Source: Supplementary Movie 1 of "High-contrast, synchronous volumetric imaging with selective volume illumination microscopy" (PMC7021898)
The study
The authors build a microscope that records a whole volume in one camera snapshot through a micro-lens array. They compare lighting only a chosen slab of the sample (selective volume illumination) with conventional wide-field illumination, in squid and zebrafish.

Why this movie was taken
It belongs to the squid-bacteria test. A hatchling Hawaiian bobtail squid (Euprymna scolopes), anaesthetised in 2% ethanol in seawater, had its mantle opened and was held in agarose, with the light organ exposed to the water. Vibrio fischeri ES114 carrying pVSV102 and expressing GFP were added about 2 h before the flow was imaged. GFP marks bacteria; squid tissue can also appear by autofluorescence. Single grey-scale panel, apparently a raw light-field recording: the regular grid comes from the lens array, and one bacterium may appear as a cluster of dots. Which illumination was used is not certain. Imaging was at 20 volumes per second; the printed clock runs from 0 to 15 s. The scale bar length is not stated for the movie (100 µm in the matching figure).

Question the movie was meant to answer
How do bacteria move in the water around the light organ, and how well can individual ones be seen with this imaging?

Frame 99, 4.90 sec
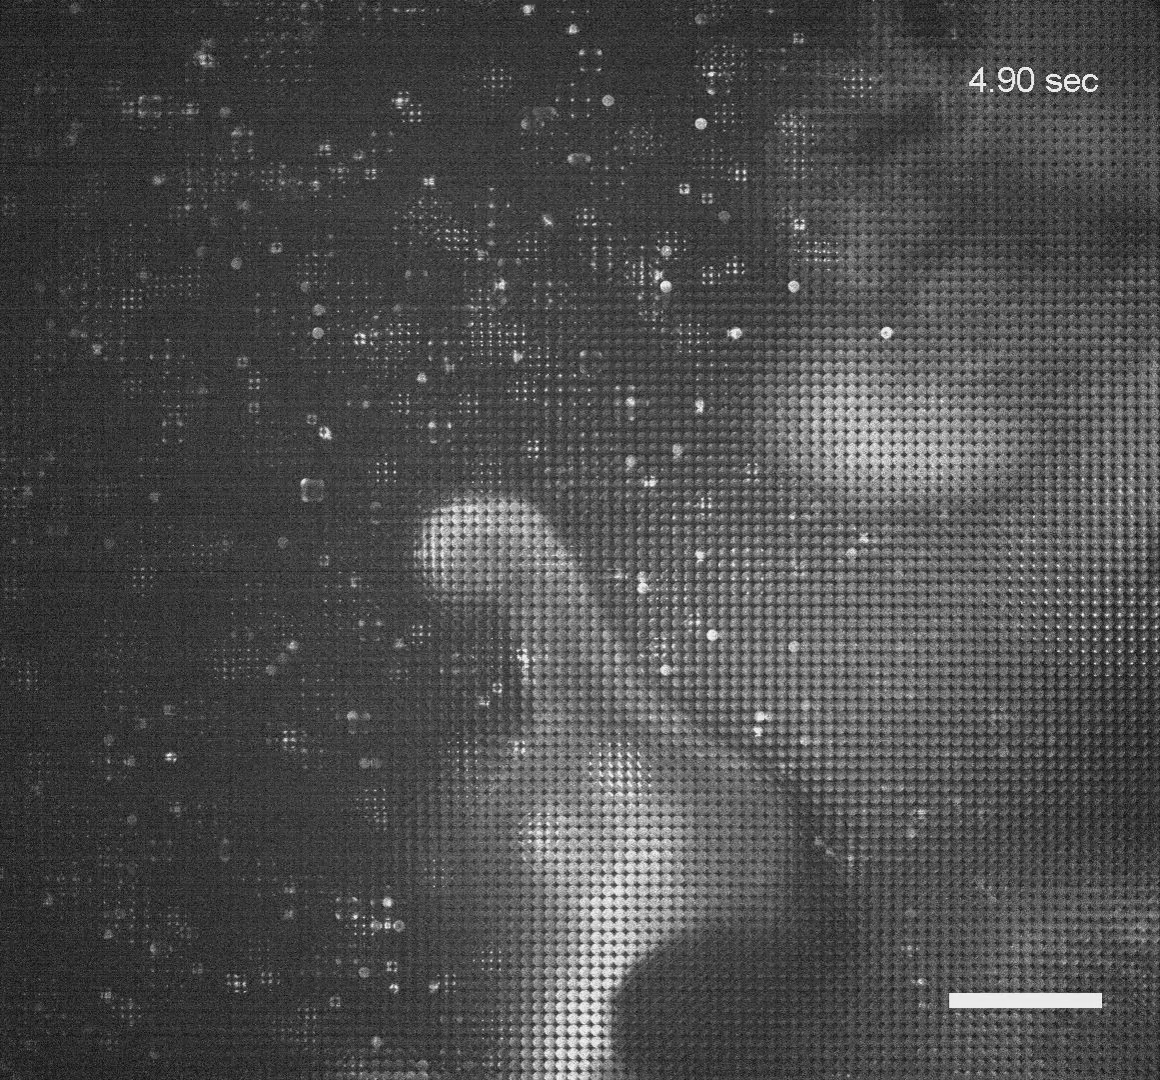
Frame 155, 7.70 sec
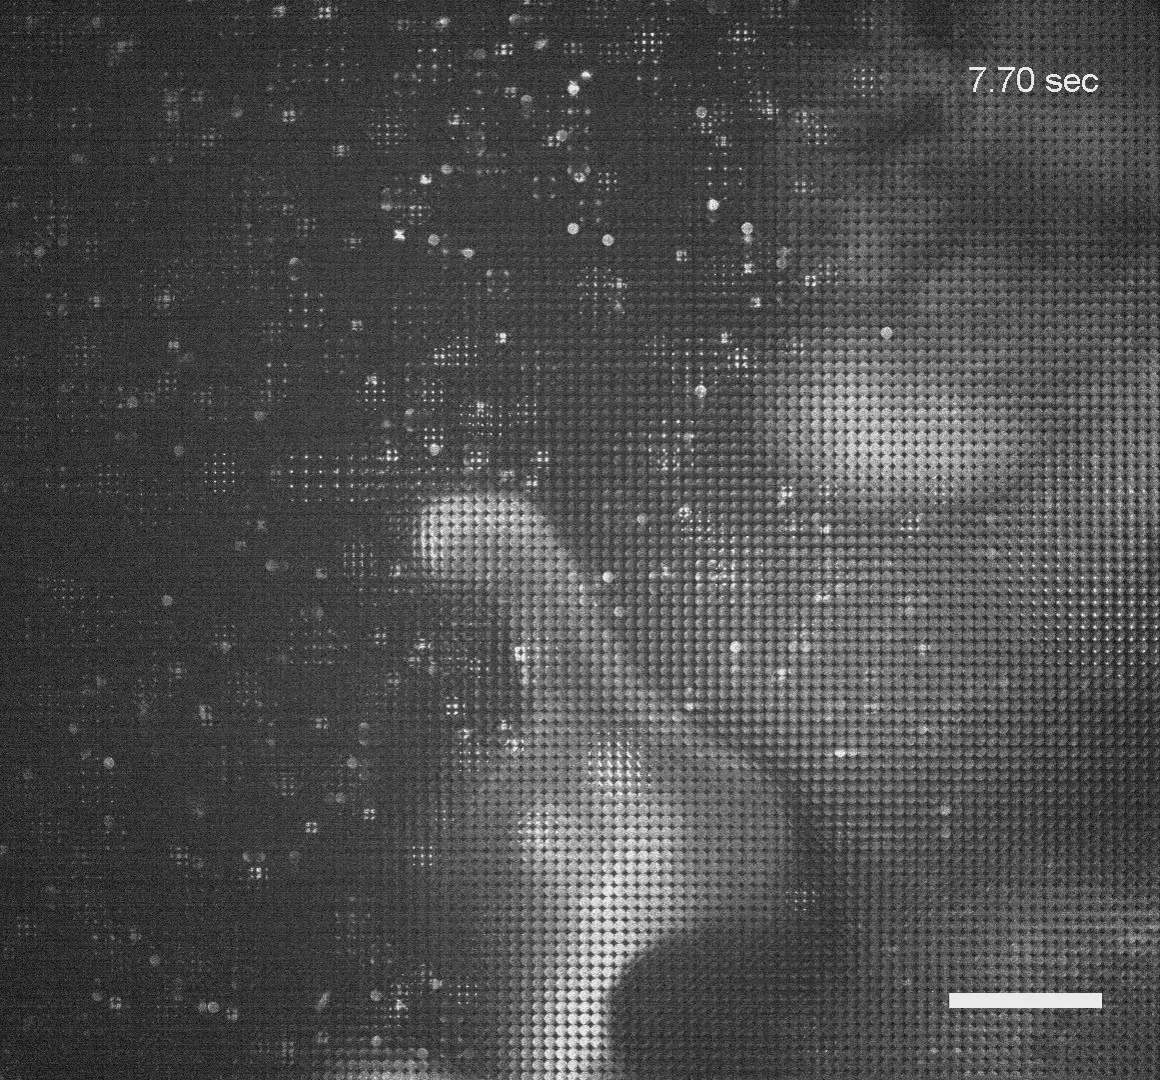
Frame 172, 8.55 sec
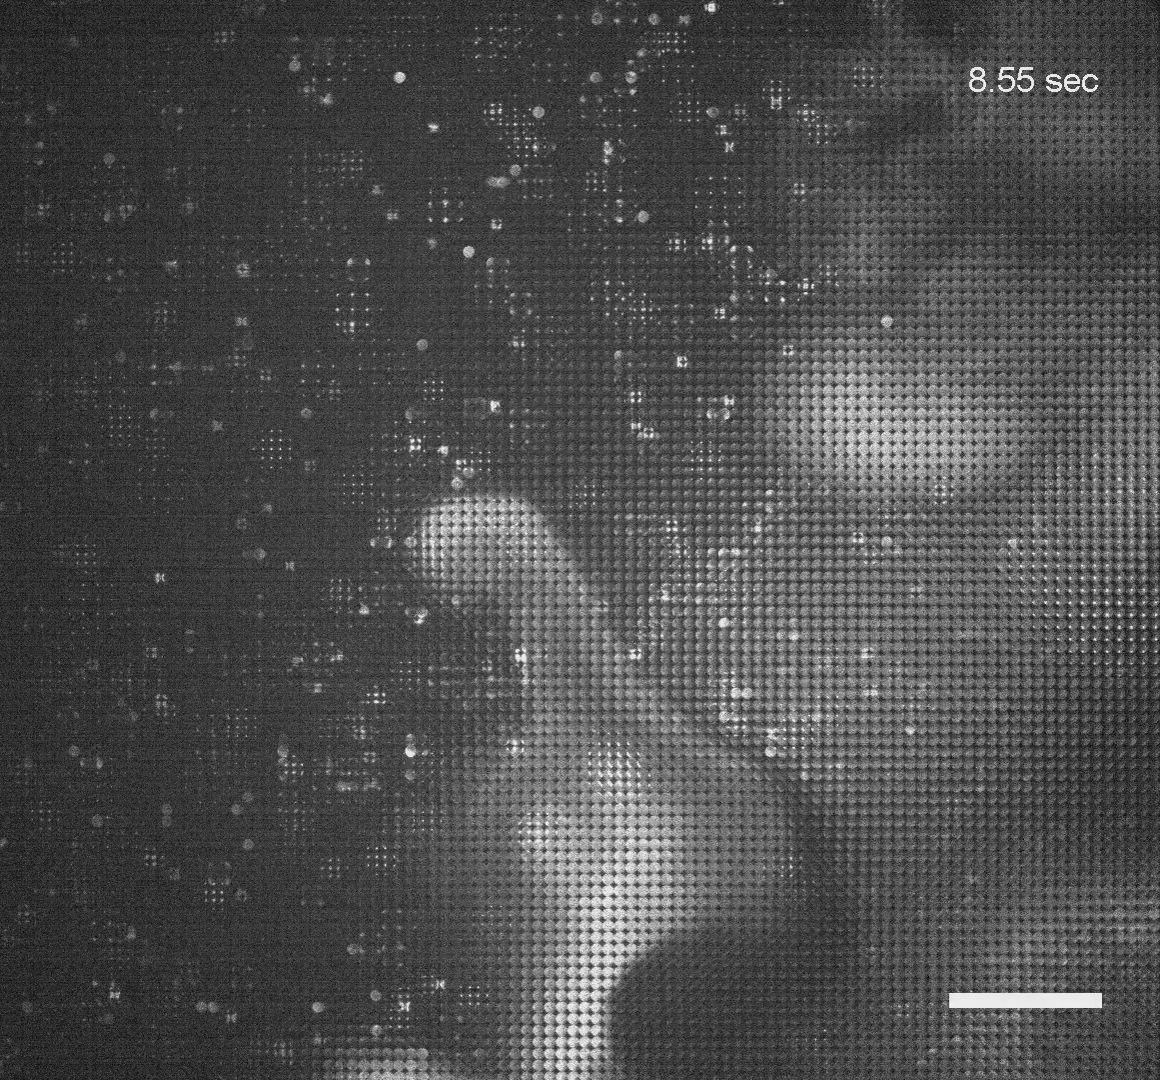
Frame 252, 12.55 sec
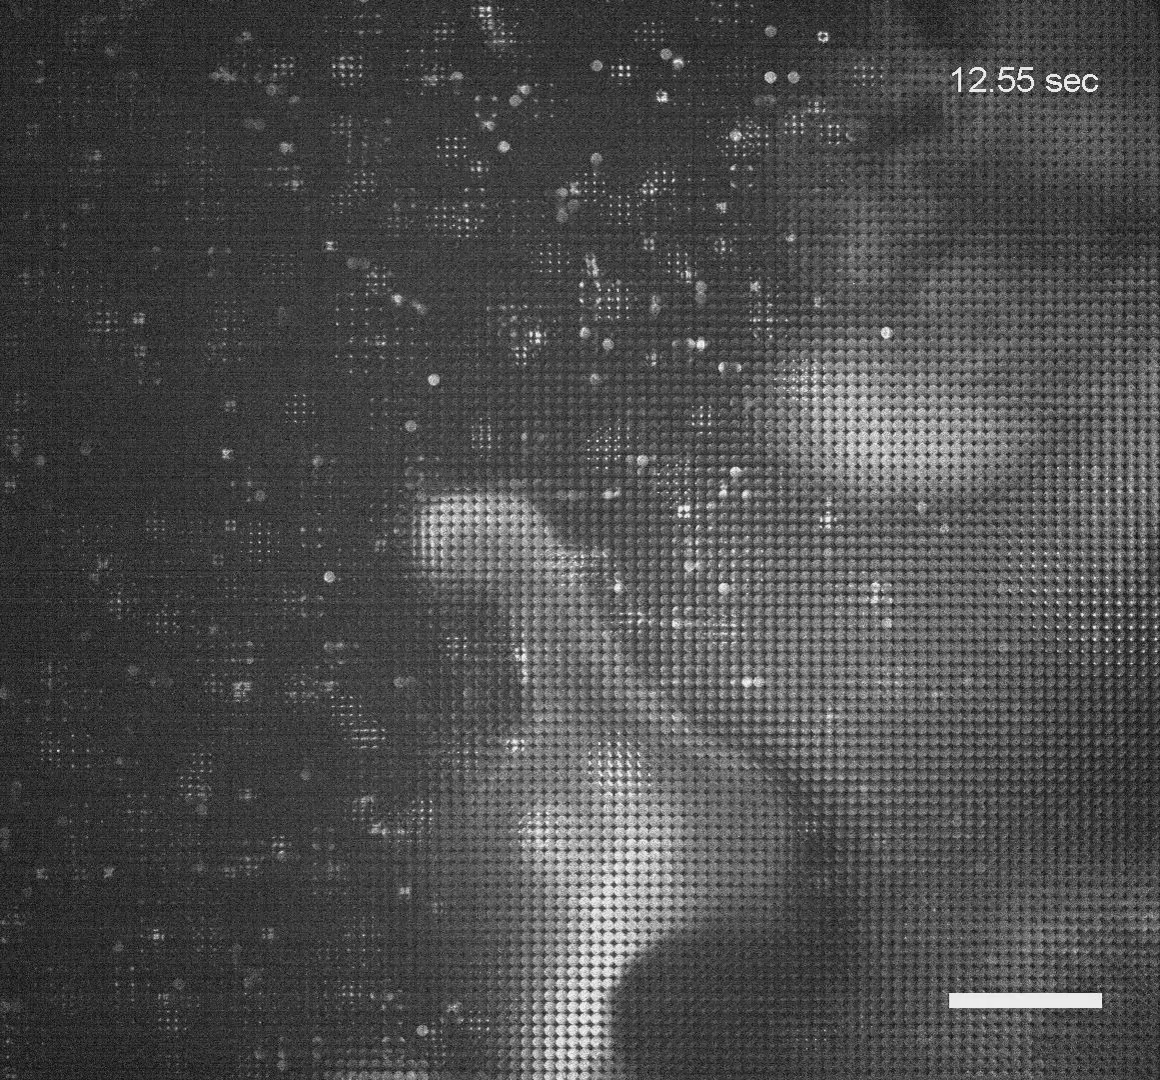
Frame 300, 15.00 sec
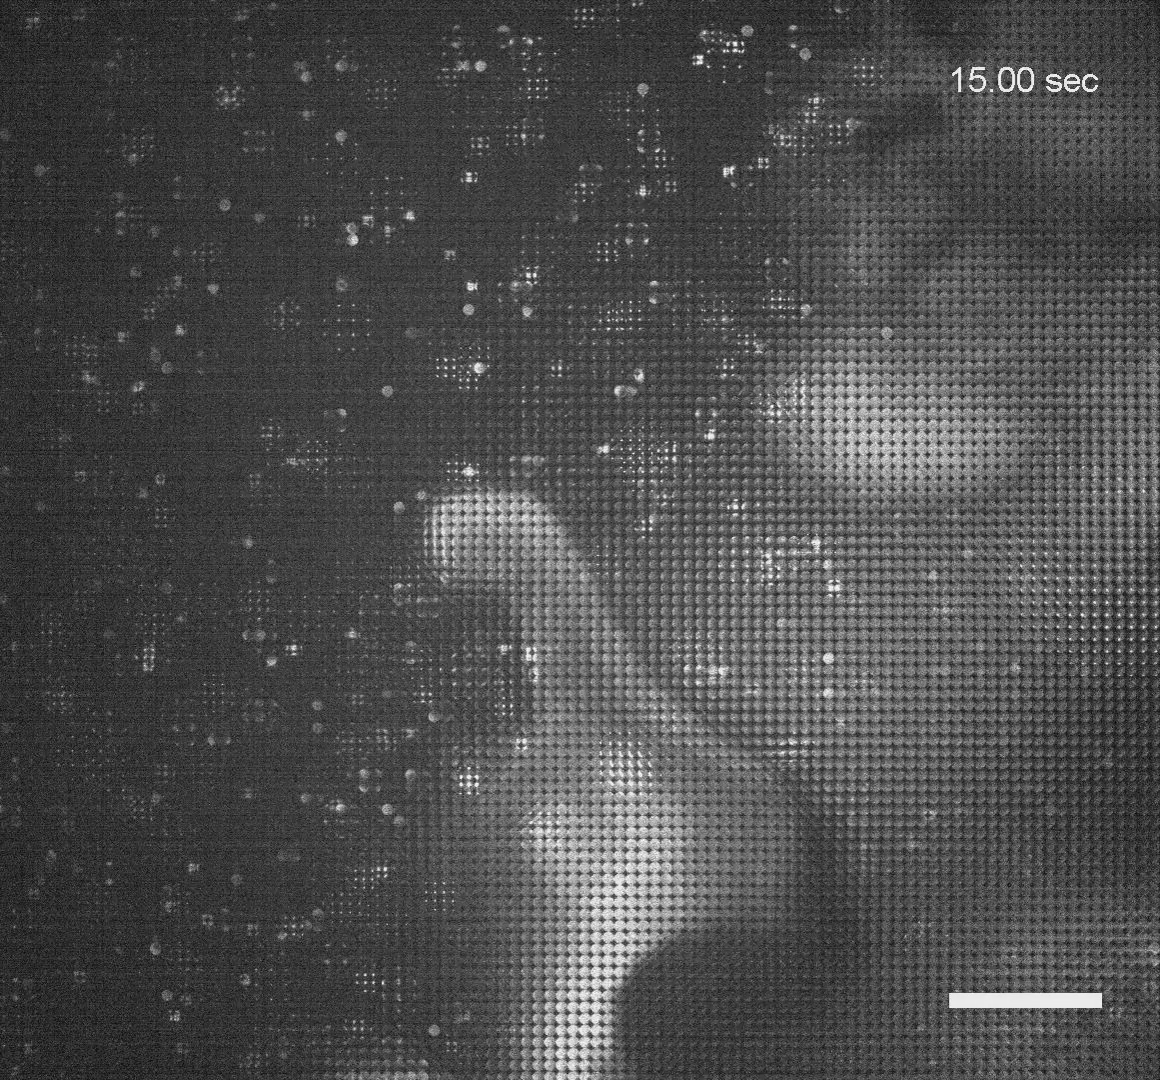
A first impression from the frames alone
Repeated fast passage over or under the appendage shaft. Seen: a dot grid overlies the shaft at 11.50 s; signal enters at the convex flank at 12.55 s and lies farther across the shaft at 12.80 s. A denser group later reaches the flank, followed by a bay cluster near 13.85-13.95 s, as in the 0.50-0.90 s sequence. If the cells are the same, crossing is about 250 µm/s, several times faster than elsewhere in the loop. Inference: a fast layer close to the ciliated surface may link the two sides of the appendage, making it part of a three-dimensional circuit rather than an obstacle. No cell is tracked throughout.

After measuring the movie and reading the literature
Flank and bay bacteria mostly differ in depth
In one baby squid, bacteria do slip across the face of a ciliated arm of the light organ, but few were seen, they were not unusually fast, none was followed all the way across, and those appearing on the far side mostly emerged at a different depth.

First, what could not be tested: no bacterium was followed across the appendage (0 of 17 shaft tracks), nothing outside the lit slab is visible, and there are no beads or non-motile cells. All numbers come from one animal.

A juvenile bobtail squid gathers its symbiont with ciliated appendages. The first reader saw signal reach the convex flank, lie over the shaft, and then a cluster in the bay beyond, and proposed a fast layer joining the two.

The raw movie is a light field, so depth can be recovered. I refocused all 300 frames and calibrated depth with the authors' z-coloured tracks (correlation 0.76, n=337).

Bacteria do move over the shaft: 17 tracks in 15 s, 13 of them in a layer near the low-z face. The 12.55 s event is real. But the layer is not fast: median 67 µm/s, against about 132 in the right field and 96 in the bay. The one fast step, if it is a single cell, coincides with a twitch of the appendage; the cell then moves at about 51 µm/s. Bay bacteria planted computationally on the shaft were found 89% of the time, so background glare does not explain the scarcity, though tissue may hide cells.

Depth argues against the link. At the flank 159 tracks end at median z 12 µm; in the bay 116 begin at median z 64 µm, only 4% below 20. Bay cells sink as they leave, and the authors' colours agree (85% descending, n=34). Flank and bay counts show no correlation at the proposed delay (r 0.03; null limit 0.33). This leans toward the first reader's own refuting outcome.

Some results pull the other way. The depth ranges overlap. The authors' colours beside the flank are mid-depth (median 37-47). My steep dive at the flank was not seen in nine comparable author tracks. The deepest bay cells rise. I therefore claim only that most bay cells in this recording are unlikely to come from the visible shaft layer, at about 65%.

Where bay water does come from, and whether cilia drive it here, is inference. The source paper plots these tracks by depth and speed (Fig. 3c, Supplementary Fig. 6) without describing an offset in the passages read. Cilia-driven recirculation around these appendages is known (PMC9632347); Nawroth 2017 could not be opened. Movies 2 and 3 are the same recording. A three-dimensional circuit stays plausible; a fast shaft link is not supported.

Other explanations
1. First reader's fast shaft-hugging layer feeding the bay. For: real leftward crossers, one possibly fast step, overlapping depths for a minority. Against: 0 of 17 complete crossings, on-shaft speed below both sides, only 4% of 116 bay births at z<20, no lagged correlation. As main supply: about 12%. A small unseen contribution is not excluded.
2. Passage outside or at the edge of the slab, especially the high-z side, supplying the bay. For: bay births at high z; two shaft tracks at z about 82 and a few yellow-orange author tracks on the shaft. Against: never followed. About 40%; compatible with the best explanation.
3. Twitch or light-field spread mimicking crossing. The twitch does light up the outline at 12.55-12.80 s, but a discrete refocused spot stays on the shaft about 10 frames. As the whole explanation: about 8%.
4. Active swimming. Not separable without beads or non-motile cells; 97-99% leftward direction favours advection. About 5% as main cause.
5. Depth bias beside bright tissue. Bay depth agrees with the authors' colours; flank dive does not. Enough to undo the flank/bay depth difference: about 15%.

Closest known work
PMC7021898 (source, opened): the same recording, tracked in 3D and plotted by depth and speed. What is left: comparing flank endings, shaft tracks and bay births by depth, and testing for continuity.
PMC9632347 (Gundlach 2022, passages read) is the nearest other paper opened: long metachronal cilia on outer appendage regions, short random cilia on inner surfaces, vortices bringing bacteria to a stagnation zone above the pores, recirculating flow, U about 500 µm/s. Same: cilia-driven recirculation around the appendages. Differs: no depth-resolved path across one appendage in the passages read.
Nawroth 2017, the primary flow study cited there, could not be opened, so it may already contain a depth-resolved path. Other hits seen as titles and openings only.

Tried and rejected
Rigid registration of the tip did not isolate the twitch. Plain median subtraction left bright moving edges at frames 252-258. The first hue-to-depth mapping failed because the colour bar was not found; depth numbers in a check are void and a check replaces them. Sharpness of static shaft edges peaked at z=50 almost everywhere, a native-plane artefact, so the shaft's own depth is unknown; moving cells also pile up near z=50. The largest flank-bay correlation at any lag was 0.37 at -45 frames, bay leading, outside the proposed window and not tested for significance. The flank dive is not claimed, because the authors' colours did not confirm it. Which slab face is nearer the objective was not determined.

